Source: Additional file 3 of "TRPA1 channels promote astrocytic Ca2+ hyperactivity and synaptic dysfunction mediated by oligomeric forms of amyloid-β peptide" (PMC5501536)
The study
The authors image calcium in astrocytes of the CA1 stratum radiatum in acute mouse hippocampal slices, in whole populations and in the fine processes of single cells, and test what soluble amyloid-β oligomers do to it.

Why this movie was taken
It is part of the basic description of calcium activity in astrocyte processes, apparently in an untreated slice from a young Swiss mouse (postnatal day 17-23); the caption does not state the treatment. For process imaging, one astrocyte is filled through a patch pipette with the calcium dye Fluo-4 (grey, brighter when calcium rises). Both panels show the same field: raw data on the right; on the left, events pseudo-coloured by the authors, blue for 'focal' (1-4 contiguous subregions of about 1 µm²) and red for 'expanded' (more than 4). Single confocal plane, acquired every 1.2 s for 5 min; the movie has fewer frames than this implies, so its frame step is uncertain. Clock at lower left of the left panel; scale bar 5 µm.

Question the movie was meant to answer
Where and when does calcium change along the process, and how far does each change extend?

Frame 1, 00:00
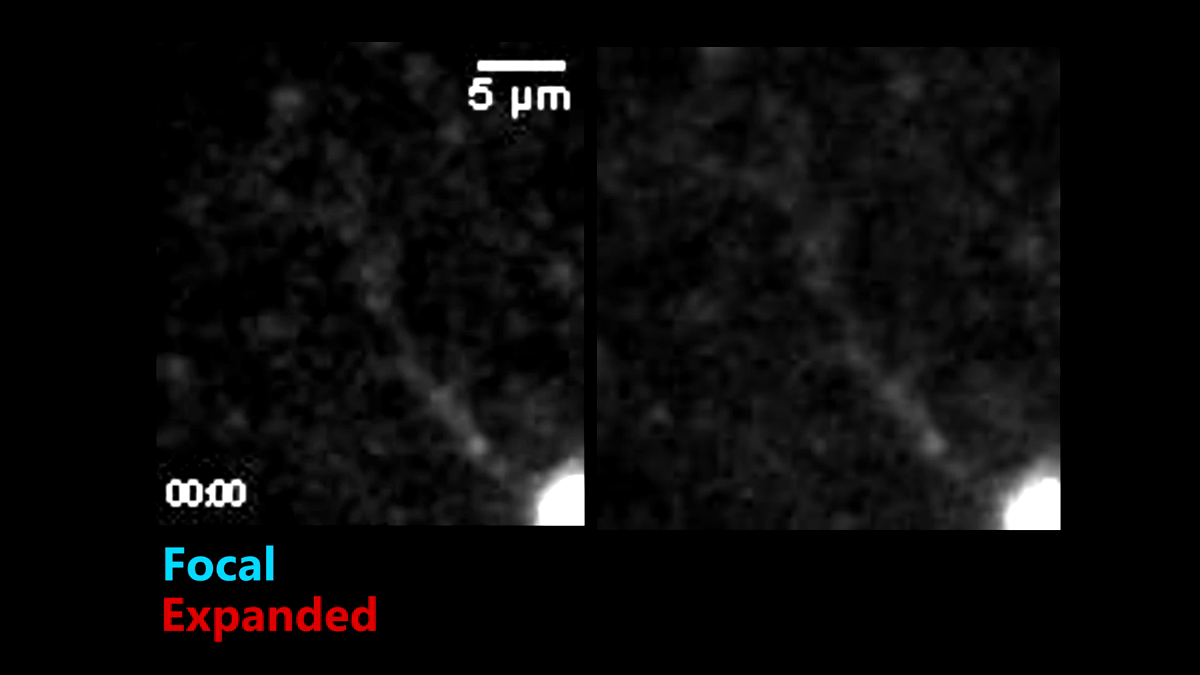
A single astrocyte in CA1 stratum radiatum, filled with Fluo-4 through a patch pipette, sends a main process out among the synapses of the surrounding neuropil. The very bright body at the base of the process is probably the soma. Its saturation mostly reflects its large dye-filled volume, so it cannot be read as high calcium. The process runs about 20 µm from it, thinning and fading into branchlets too fine to resolve in one confocal plane.

In other work on astrocytes of this layer, resting calcium averages about 60 nM and differs from region to region within one cell (PMC7068654). Brief rises come from IP3 receptors on the endoplasmic reticulum, often downstream of transmitter receptors, and from entry across the plasma membrane; pumps then clear them. A rise can stay within about a micrometre, or recruit neighbouring stores and spread. The recording tests which happens here by sorting events as focal or expanded.

At 00:00 the process appears to be at rest: no event is marked, and Fluo-4 is dim along the shaft, with slightly brighter swellings near the base and midway out. These could be thicker parts of the process, branch points, or locally raised calcium; one frame cannot separate them. The faint spots beside the shaft may be fine branchlets crossing the plane, or noise.

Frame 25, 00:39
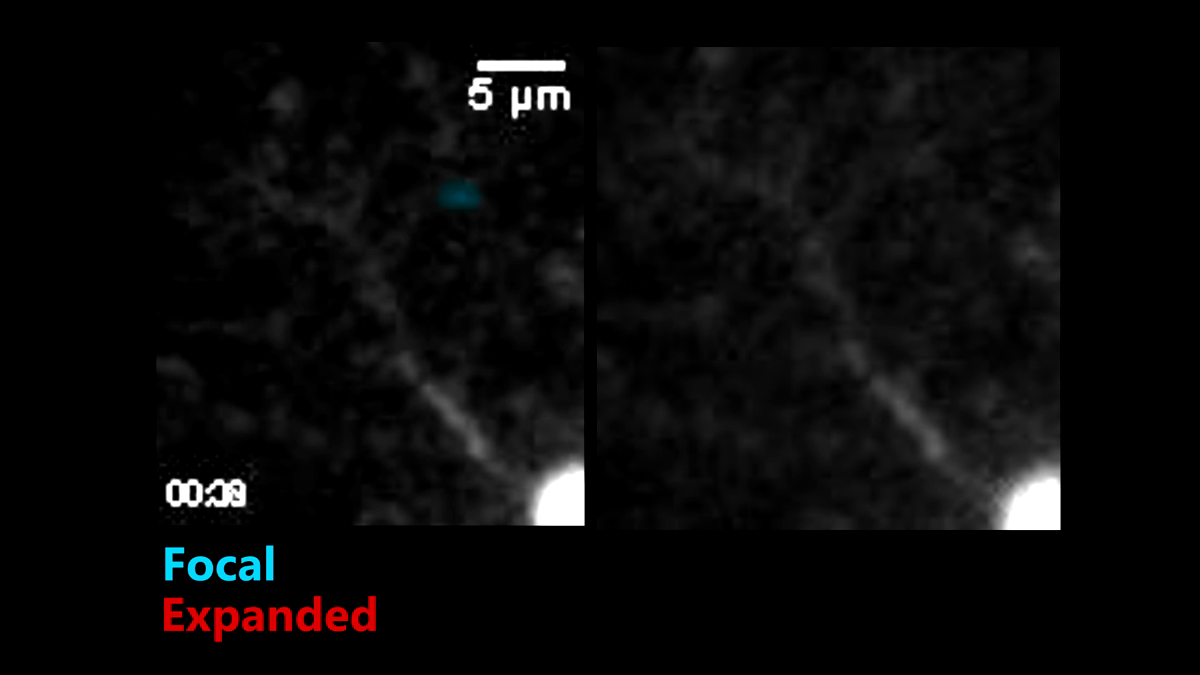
The astrocyte's calcium activity is confined to small territories at the far end of the process. A focal event about 4-5 µm long is marked without a break from 00:13 to 00:30 beside the outer bend of one fine distal branchlet, so the detection reports one long rise rather than several brief ones. At 00:39 a separate focal event, about 2.5 µm across, appears about 11 µm away on the other side of the shaft, probably in another fine branchlet. No event is marked between the two and about 8 s separate them, which argues against a travelling wave.

Each site probably has its own trigger, such as nearby synaptic release, local entry across the membrane or a small store release, with clearance and buffering keeping it local. Raw Fluo-4 does not rise measurably at the first site, so that event rests on the authors' detection. At the second it lifts by about a third for a single frame, near the limit of the flicker.

The shaft shows no event. Its bright swellings shift from frame to frame, so they are partly noise rather than fixed anatomy.

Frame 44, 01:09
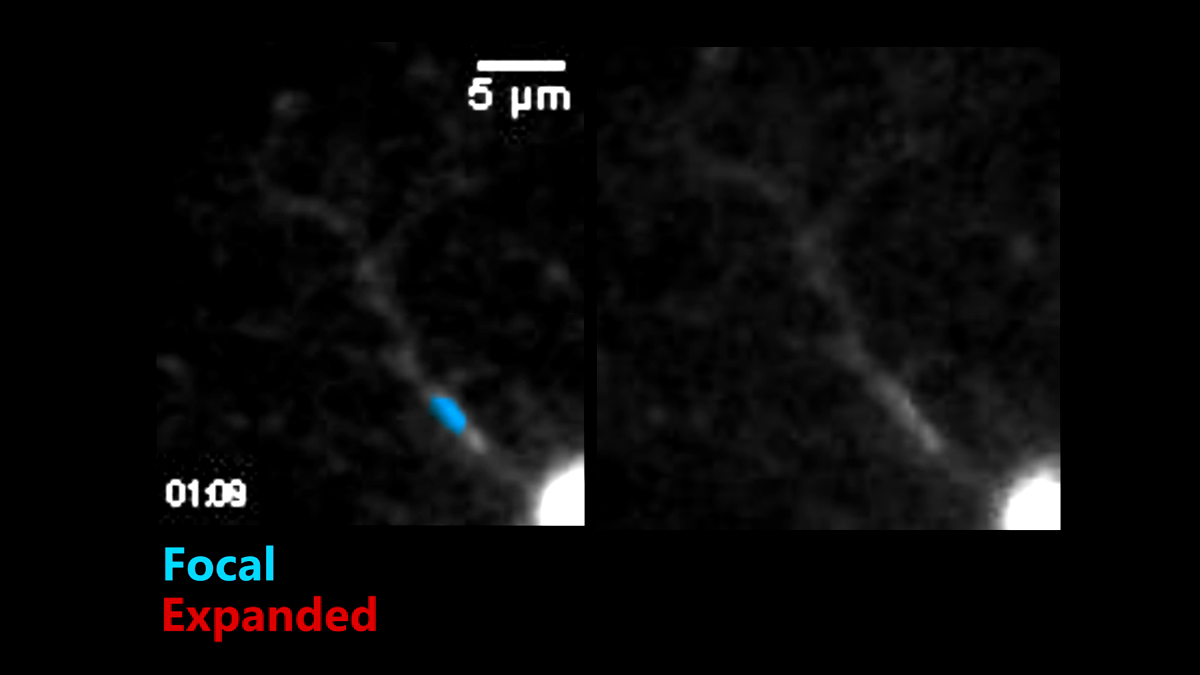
The astrocyte's activity moves from a distal branchlet to the shaft, but each calcium rise still stays local. The distal site seen at 00:39 is marked again, almost in place, from 00:46 to 00:48. In the next frame the mark there is gone and a new focal event, clear in raw Fluo-4, sits about 2.5 µm farther from the fork. That is either local spread to a neighbouring store or a separate release. A fork now resolved in the process sends a thin limb toward these sites, supporting the guess that they lie in a branchlet of this cell.

From 00:54 to 01:01 a roughly 5 µm stretch of shaft near the soma is active. Raw Fluo-4 there climbs by about a third over a few seconds and decays within about 5 s. By 01:09 it rises again almost as much. The mark is now shorter and stronger, but the raw signal lifts over the whole earlier stretch, so this is probably the same site firing twice rather than a smaller, stronger event. No event is marked between shaft and branchlet, so a spreading wave is unlikely, though a rise below detection could link them.

Recurrence about 14 s apart suggests a preferred site, probably IP3 receptors on shaft endoplasmic reticulum releasing, being cleared and releasing again; repeated membrane entry would look similar.

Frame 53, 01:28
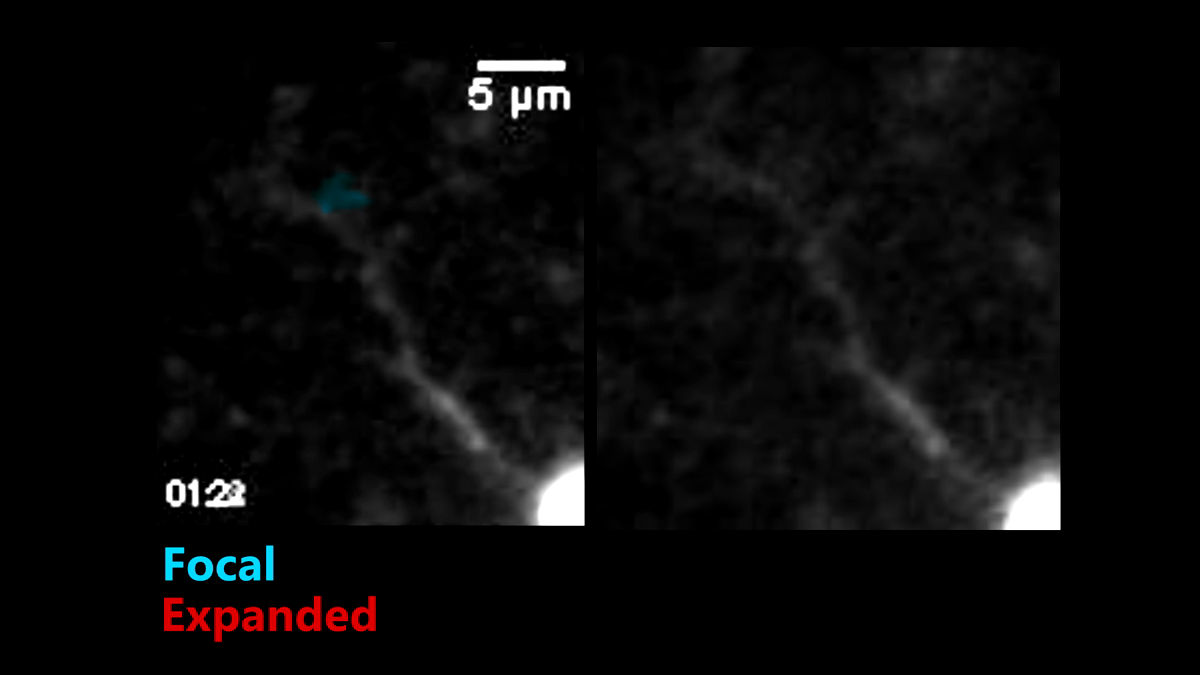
The astrocyte's calcium activity shifts from the shaft to its thin distal branchlets, and each rise still stays focal. The shaft rise near the soma stays marked through 01:12 and has cleared by 01:14. From 01:17 to 01:20 a site about 4 µm long is active beyond the thin fork limb. It lies about 2-3 µm from the 00:39 site without overlapping it, so it is a neighbouring territory on the same side. Raw Fluo-4 there brightens by about half, so this is one of the better supported focal rises. By about 01:22, where the on-screen digits blur, a new focal event sits for a single frame on the other limb, roughly 8 µm away, with no clear change in raw Fluo-4.

The fork joining the limbs shows no event during this switch, so a wave passing through it is unlikely. The two limbs probably signal independently, each responding to its own local input or releasing calcium spontaneously. Both marks are fainter than the shaft's. If mark strength follows Fluo-4, this may reflect less dye in a thin branchlet as well as a smaller rise.

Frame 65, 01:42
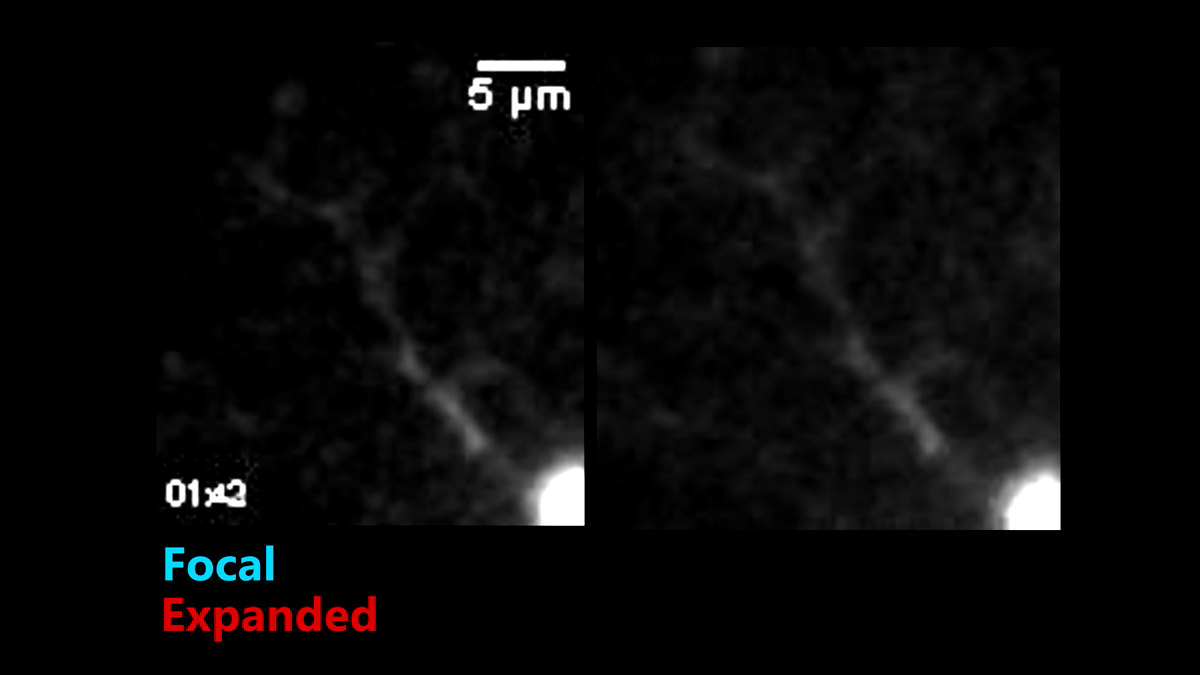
The astrocyte shows no marked event for about 14 s, then one brief focal rise is marked at its fork. The distal-limb event has cleared by 01:25. Near 01:25 the shaft stretch that fired earlier brightens again, to nearly its marked level, without being marked; a small focus change could contribute. From 01:39 to 01:41 a patch about 2.4 µm long is active at the fork, and by 01:42 it has gone, so it lasted about 3 s. If it is a real rise, pumps and buffers removed the calcium before neighbouring stores were recruited.

The fork lies only 4-5 µm from the last distal site, but about 16 s separate the two events, far too long for a wave between them, so this is probably a new local release or entry. Raw Fluo-4 at the fork does not rise clearly, so the event rests on detection and says little about how easily the fork responds.

A side branchlet near the soma grows clearer from about 01:36 and by 01:42 is about half again as bright as earlier. It carries no mark, and the shaft at its base brightens only slightly. A slow calcium rise in the branchlet and a small focus change both remain possible.

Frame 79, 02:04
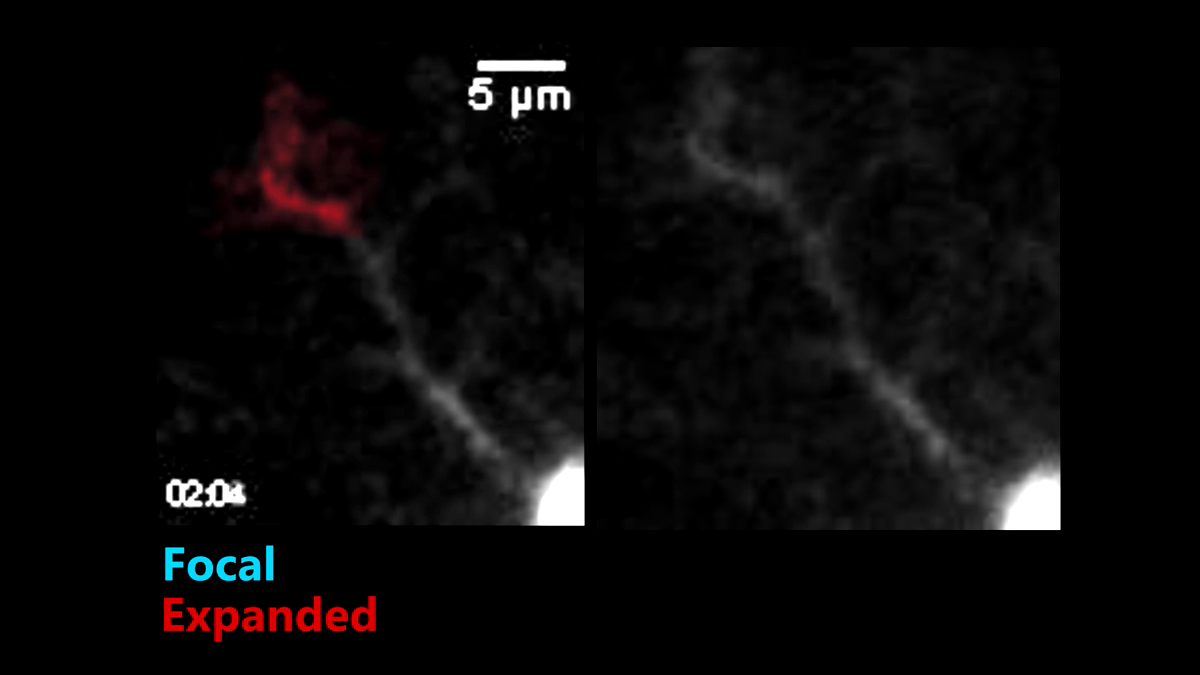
The astrocyte now produces its first expanded calcium rise, after a run of focal ones in the same distal limb. A focal event is marked at the limb's outer bend at 01:50. In the next two frames another is marked about 3 µm nearer the fork, either a slow shift or a separate release; neither clearly lifts raw Fluo-4. The limb is unmarked from 01:55 to 02:03, though raw Fluo-4 has begun to climb by 02:03, and by 02:04 roughly 10 µm of it is active. Unlike most earlier events, this one strongly brightens raw Fluo-4, exposing a continuation beyond the bend. The fainter active region alongside probably includes unresolved branchlets.

The onset suggests an origin in the outer part. By 02:04 the continuation beyond the bend has nearly tripled over rest, the limb has roughly doubled, its end near the fork has gained only about a third, and the fork has hardly changed. Calcium-induced release between neighbouring IP3 receptor clusters could carry it inward, as could diffusion from a strong outer source. The limb itself rises almost together, so broad synaptic input is also possible. The earlier focal events may have primed these stores, but that is a guess. The shaft and other limb show no rise yet.

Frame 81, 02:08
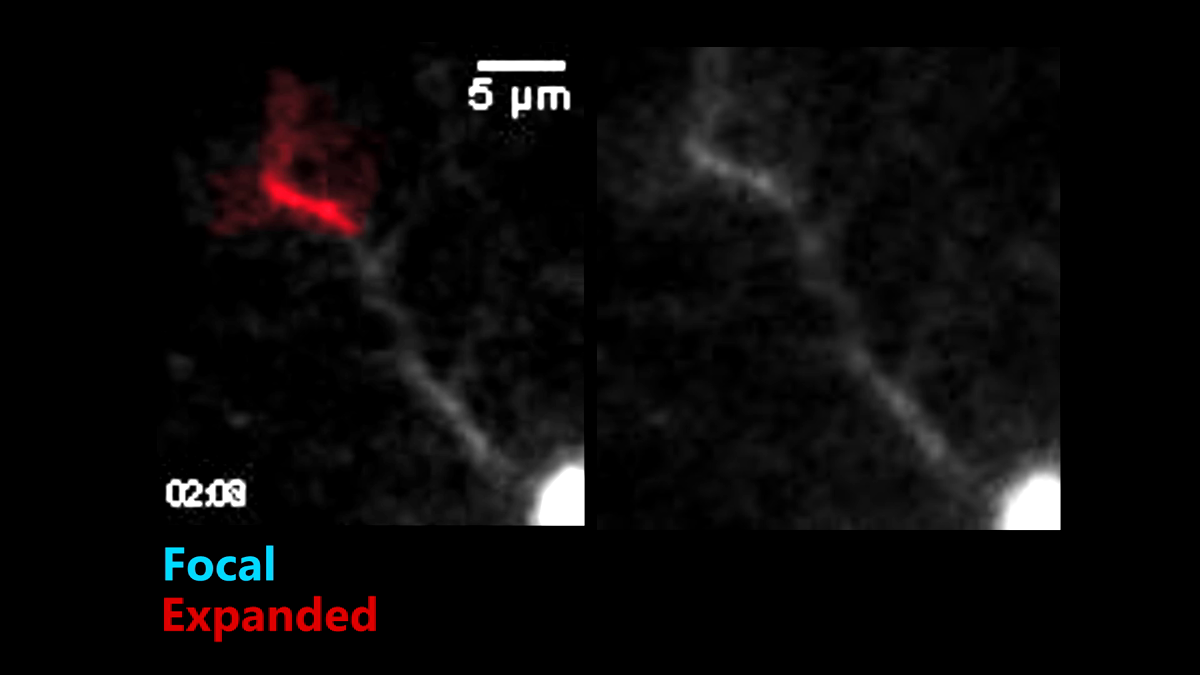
The expanded calcium rise is still building in the distal limb and is extending toward the fork. The limb between its outer bend and its midpoint brightens steadily over about 4 s, to roughly three times its resting level. Calcium is therefore probably still being added faster than pumps and buffers remove it. Sustained IP3-receptor release would do this, as would continuing membrane entry. The continuation beyond the bend has already stopped climbing, whereas the limb's end near the fork, barely raised at 02:04, is now up by one half to nearly double. This outside-in order, at roughly 2 µm/s, fits spread from an outer source better than uniform activation, although the middle of the limb still rises almost as one.

Raw Fluo-4 brightens most along the limb, with a fainter haze beside the bend that probably comes from branchlets too fine to resolve. The fork, which carries no mark, is now up by about a quarter, while the shaft beyond it is still at rest. The marked edge therefore stops short of the real one. Calcium or IP3 is probably leaking past it, diluted by the thicker junction.

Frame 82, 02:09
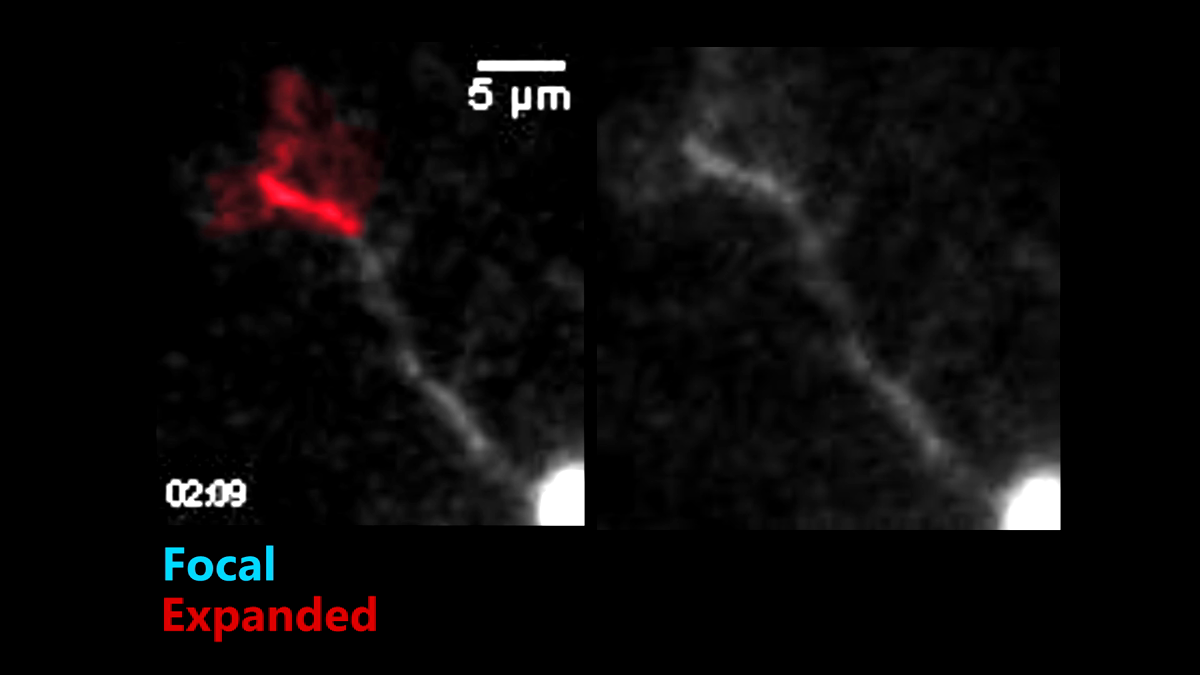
The expanded calcium rise is still growing in the distal limb and now reaches the fork. In the second or so since 02:08, raw Fluo-4 in the limb climbs by a further fifth or so, to more than three times its resting level, so release or entry still outpaces pumping. The limb's end nearest the fork gains most in proportion and the elevation is more even along its length. Diffusion along the limb, or late recruitment of stores near the fork, could even it out; one step cannot separate them.

The marked territory still ends about 2 µm short of the fork, yet raw Fluo-4 at the fork is about half above rest, and the first micrometres of shaft below it begin to brighten. The rise weakens steeply with distance, as expected if calcium or IP3 spreads out of the limb and is diluted, bound and pumped away, although weaker release at the fork itself would look similar. Because the event's outline barely changes while its interior does, it is probably a fixed analysis region rather than the true edge of the calcium rise.

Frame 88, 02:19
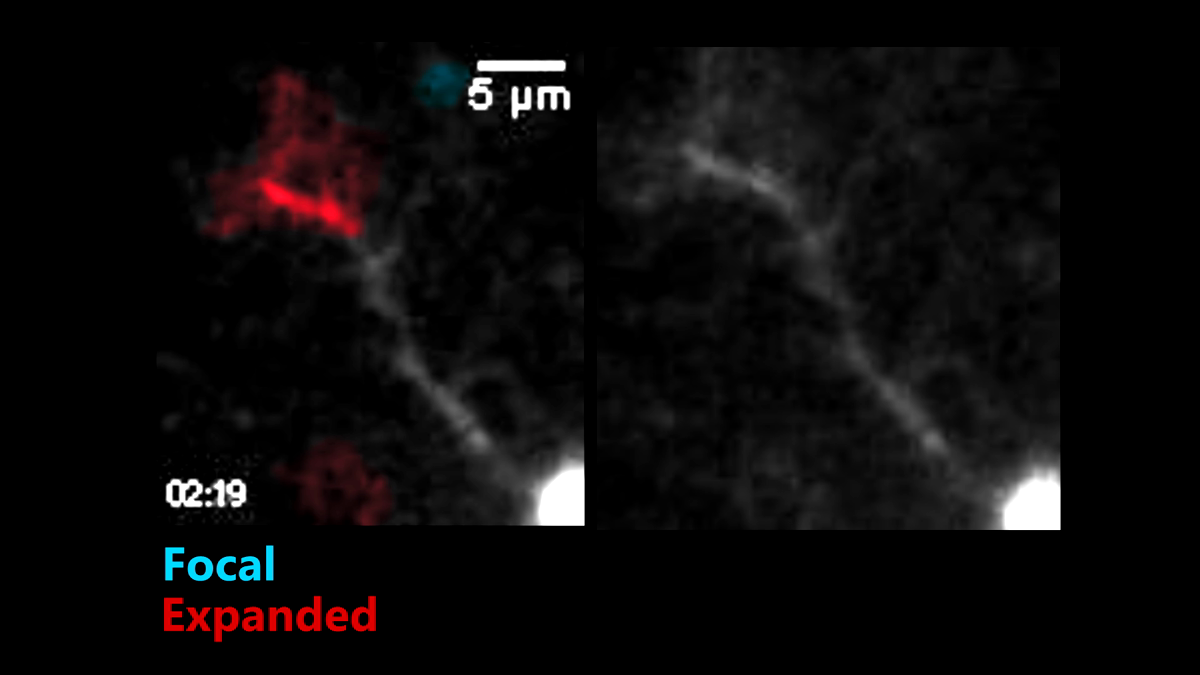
The astrocyte sustains the expanded rise in its distal limb while separate calcium rises begin elsewhere. Raw Fluo-4 in the limb peaks near 02:11 at more than three times its resting level, holds to about 02:16 and is some 15% weaker by 02:19. Release or entry is probably waning so that pumps gain ground. The territory keeps its outline as the signal weakens, supporting a fixed analysis region. The unmarked fork and the base of its other limb are about half above rest, and a smaller rise extends 4-5 µm down the shaft before merging into the flicker. The limb's rise therefore leaks past the fork but fades with distance.

At 02:17 to 02:19 a focal site about 3 µm across is active some 4-5 µm outside the territory. By 02:19 a second expanded event, about 6 µm across, lies in the neuropil about 7-8 µm from the shaft, where a Fluo-4 haze began to grow near 02:16. Both probably occupy fine branchlets of this cell, although dye passing through gap junctions into a neighbour is possible.

The limb's rise has died out along the shaft well before reaching the neuropil site, so a wave through the shaft is unlikely. Separate local triggers fit better, but shared synaptic input or an out-of-plane connection remains possible.

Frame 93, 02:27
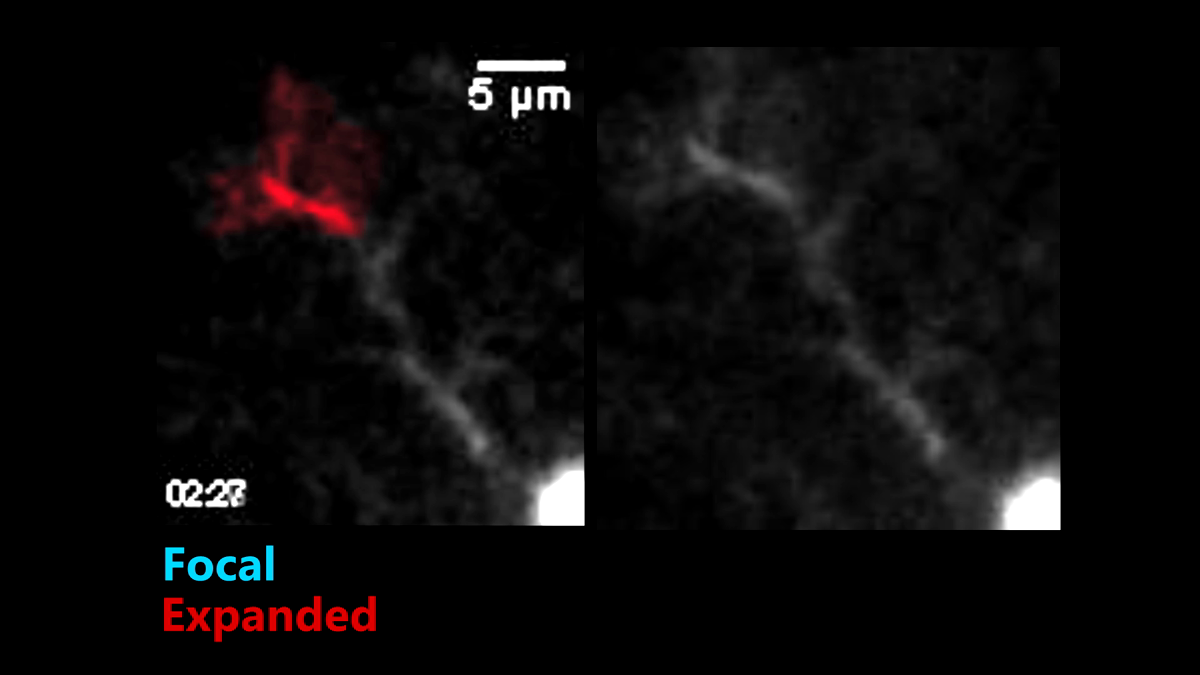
The astrocyte clears its brief calcium rises within seconds while the distal limb stays elevated, about 23 s after its rise began. The far focal site is gone by 02:20. The expanded neuropil event lasts through 02:24 and has cleared by 02:26, so a large territory does not by itself mean a long event. The limb's raw Fluo-4 recovers a little near 02:24 and by 02:27 is again near its 02:19 level, so release or entry there still nearly matches pumping.

A new focal event about 3 µm long appears by 02:22 beside the neuropil event and disappears with it. Its brightest end sits on a faint Fluo-4 spot also visible before and after, probably a dye-filled branchlet crossing the plane. Their closeness suggests local spread or shared input, but neighbouring independent releases are possible.

The side branchlet near the soma brightens by about 40% from 02:19 to 02:27 in the place seen at 01:42, so it is real anatomy. The shaft at its base does not brighten with it and the soma's outline is steady, so an unmarked calcium rise in the branchlet is at least as likely as a slight focus change.

